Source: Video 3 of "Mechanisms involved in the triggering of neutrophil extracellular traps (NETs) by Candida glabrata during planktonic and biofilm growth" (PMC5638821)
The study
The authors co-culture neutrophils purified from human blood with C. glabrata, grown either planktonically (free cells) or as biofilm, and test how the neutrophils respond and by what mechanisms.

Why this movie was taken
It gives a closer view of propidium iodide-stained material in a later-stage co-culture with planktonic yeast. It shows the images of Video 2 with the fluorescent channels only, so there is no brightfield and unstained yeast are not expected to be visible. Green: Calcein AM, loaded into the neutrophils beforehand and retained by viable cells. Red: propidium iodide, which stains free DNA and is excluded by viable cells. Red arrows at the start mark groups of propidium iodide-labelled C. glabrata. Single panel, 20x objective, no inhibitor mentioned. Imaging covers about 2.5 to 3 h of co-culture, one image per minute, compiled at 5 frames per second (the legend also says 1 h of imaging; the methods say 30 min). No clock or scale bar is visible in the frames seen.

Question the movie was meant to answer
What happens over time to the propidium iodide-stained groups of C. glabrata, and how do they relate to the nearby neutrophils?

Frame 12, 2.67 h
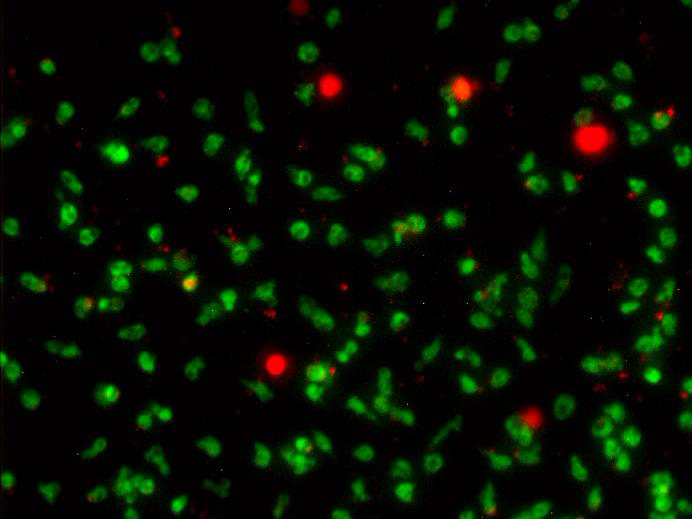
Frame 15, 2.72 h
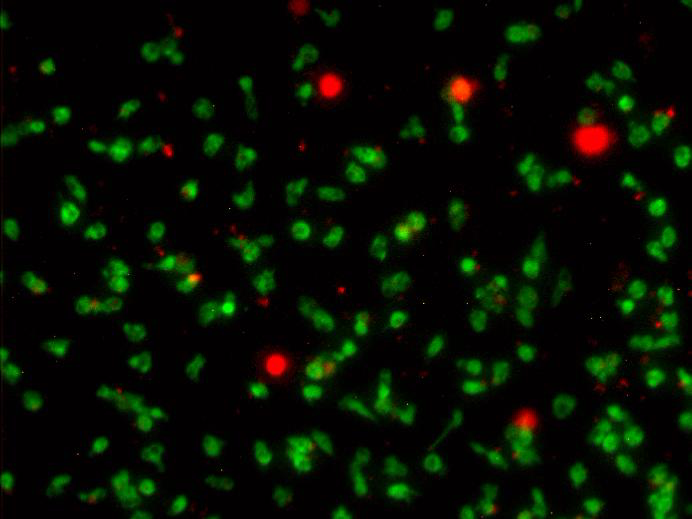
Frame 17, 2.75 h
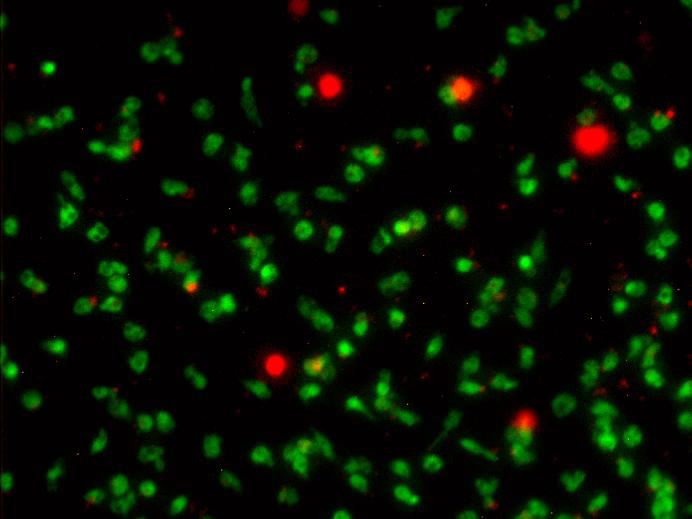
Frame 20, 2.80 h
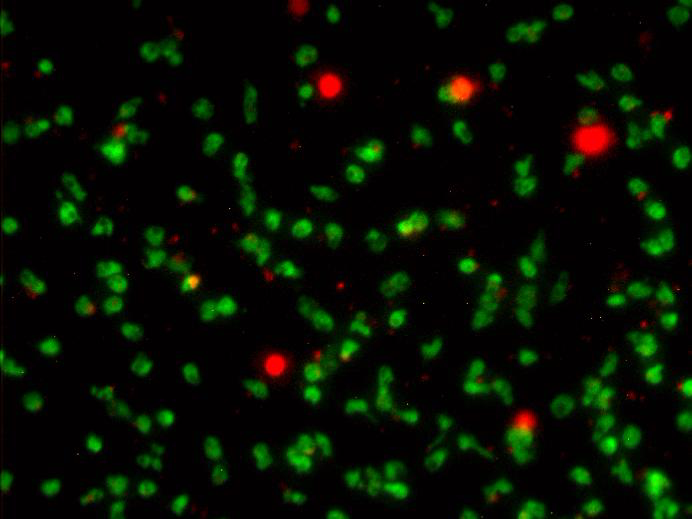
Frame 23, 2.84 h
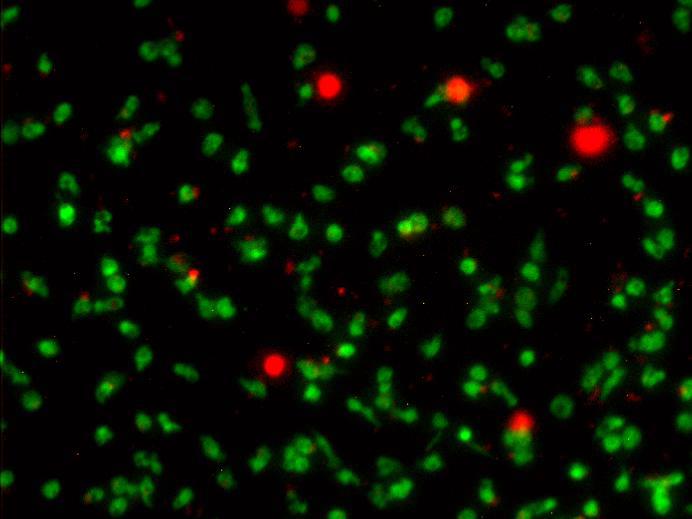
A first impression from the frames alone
One dead-cell-sized body bursts in about one minute while its total DNA stain stays nearly constant. Frames: a sharp disc becomes a wider diffuse cloud between 2.64 and 2.66 h, and no other large body does so. Earlier notes: peak signal falls about 30% in unsaturated companion images while total signal rises by less than a tenth. Inference: already stained chromatin expanded abruptly as a boundary gave way. The body was propidium iodide-positive before expanding, so permeability preceded rupture. This fits a late step of trap release, or lysis after another death.

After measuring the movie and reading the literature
One DNA-stained dead-cell-sized body expands within a minute
One of five large DNA-stained bodies measured in one field widened by a third between two pictures a minute apart with nearly the same total stain, which looks like, but is not proven to be, the known last step of a dying neutrophil letting out its DNA.

First the limits. This is one event: 1 of 5 measured large stained bodies, in one field. Three tests that a rupture or trap-release claim needs cannot be run on these files: a z-stack, a membrane label and a trap marker.

Neutrophils that die while releasing DNA usually first gather it into a round mass and later let it go. What is seen here is one propidium iodide-positive body widening abruptly between main frames 10 and 11. That movie is saturated there, but Video 2 is the same recording with brightfield and little clipping. In it the half-maximum diameter goes from 19.7 to 26.1 px in one step, against a scatter of 0.4 px, then drifts to 29.6 px. Peak signal falls by at least a third, while the total rises by at most 8-9.5%. The other four measured bodies make no such jump. The first four main frames are a repeated title frame, so the jump falls 7-8 minutes into imaging.

Could it be optical? The field stays equally sharp and no second bright body merges. Local defocus is the serious rival because it too conserves light and softens edges. At the jump a blurred copy fits worse than a magnified one, but the magnified model had more freedom, needed more total signal than was measured, and by the end the two are almost level. The spread is also lopsided at first. Against defocus, the blur needed is large and the body holds its position for over 20 minutes. I put real expansion at about 82%.

What gave way is untested. The body carries no Calcein and was stained from the first frame, so dye access preceded expansion. It also had a stronger outer shoulder than its peers beforehand, so confinement may already have been incomplete. No web-like fibres follow. Late trap release and other lysis cannot be told apart. A neutrophil touches the body before and after, which shows no cause.

The paper reports propidium iodide-positive neutrophils with 'a slight halo, suggesting NET release', and Supplementary Fig. 5 shows this body still compact. I found no description of the expansion. The sequence itself is established: gradual permeability before final rupture (PMC10285529), swelling then abrupt rupture (PMC6138659), and propidium iodide entry before leakage with ionomycin (PMC5423591).

What is left as new is one example in a C. glabrata co-culture with a one-minute bound on the abrupt step. It illustrates a known step and does not establish a new one.

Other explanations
1. This body alone moved out of focus (about 13%). For: defocus also widens, lowers the peak, softens the edge and conserves the total; late frames fit almost equally. Against: a large blur is needed (pillbox radius 11.5 px or Gaussian sigma 6 px), it fits worse at the jump though in an unequal comparison, position is held for over 20 min, and a bright brightfield object at its edge stays visible. Untestable without a z-stack.
2. Whole-field focus change (below 1%). Sharpness and other bodies unchanged.
3. Merger with a second stained cell (about 2%). No other bright body is near, total rises by at most about 9%, and a merger would not cut the peak by a third.
4. Rotation of a flat body (about 2%). It does not explain the continued spread.
5. Splice, duplication or display scaling (below 1%). Green and brightfield are continuous; other bodies do not jump.
6. Given a real expansion: secondary or osmotic lysis, other necrosis, or disturbance by the touching neutrophil (about 45% together). Not separable from NET release here. The neutrophil touches before and after; contact is not evidence of cause.

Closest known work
NEAREST: PMC10285529 (Trapalyzer 2023, opened). It states that the plasma membrane gradually becomes permeable to impermeant dye and finally ruptures, releasing DNA, and has a separate class of permeabilised cells before NETs. Same: permeability before release. Differs: E. coli co-culture or peroxynitrite, population counts.
PMC6138659 (Neubert 2018, opened): single human neutrophils live; chromatin swells to the membrane, the cell rounds, the membrane ruptures and the NET is released. Differs: PMA, LPS or ionophore, no yeast; in the passages read dye entry is not timed against rupture.
PMC5423591 (2017, opened): with ionomycin, cells stain with propidium iodide, then PI-positive material leaks out. Same order, different trigger.
PMC5529471 (2017, opened): compact Sytox-positive cells separated from NETs by area; NET area grows while dead cells stay small.
PMC5670218 (2017, opened): particle-induced necroptosis with NET-like chromatin; main alternative death route.
PMC5021349 (same laboratory, C. albicans, opened): similar imaging; no such event in passages read.
PMC7132277 (Thiam 2020): not in the open collection; title only, from search results.
LEFT AS NEW: only one example of this order in a C. glabrata co-culture, with a one-minute bound on the abrupt step.

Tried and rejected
Main-movie intensity was not used for conservation of stain, because the body is saturated. Displacement of neighbouring yeast was too noisy to use; it gave no outward push and an inward reading at lower right. The faint brightfield ring that vanishes was not counted. The claim of uniform, isotropic expansion in my first draft was dropped: the fit gain and the upper-right crescent speak against it. My first coordinate for body B was wrong and was redone on 8 frames. Video 2 was not counted as a replicate. Comparison with cytochalasin D (Video 4) is impossible without a red channel. The rising stain of bodies C, D and E was noted but not pursued.

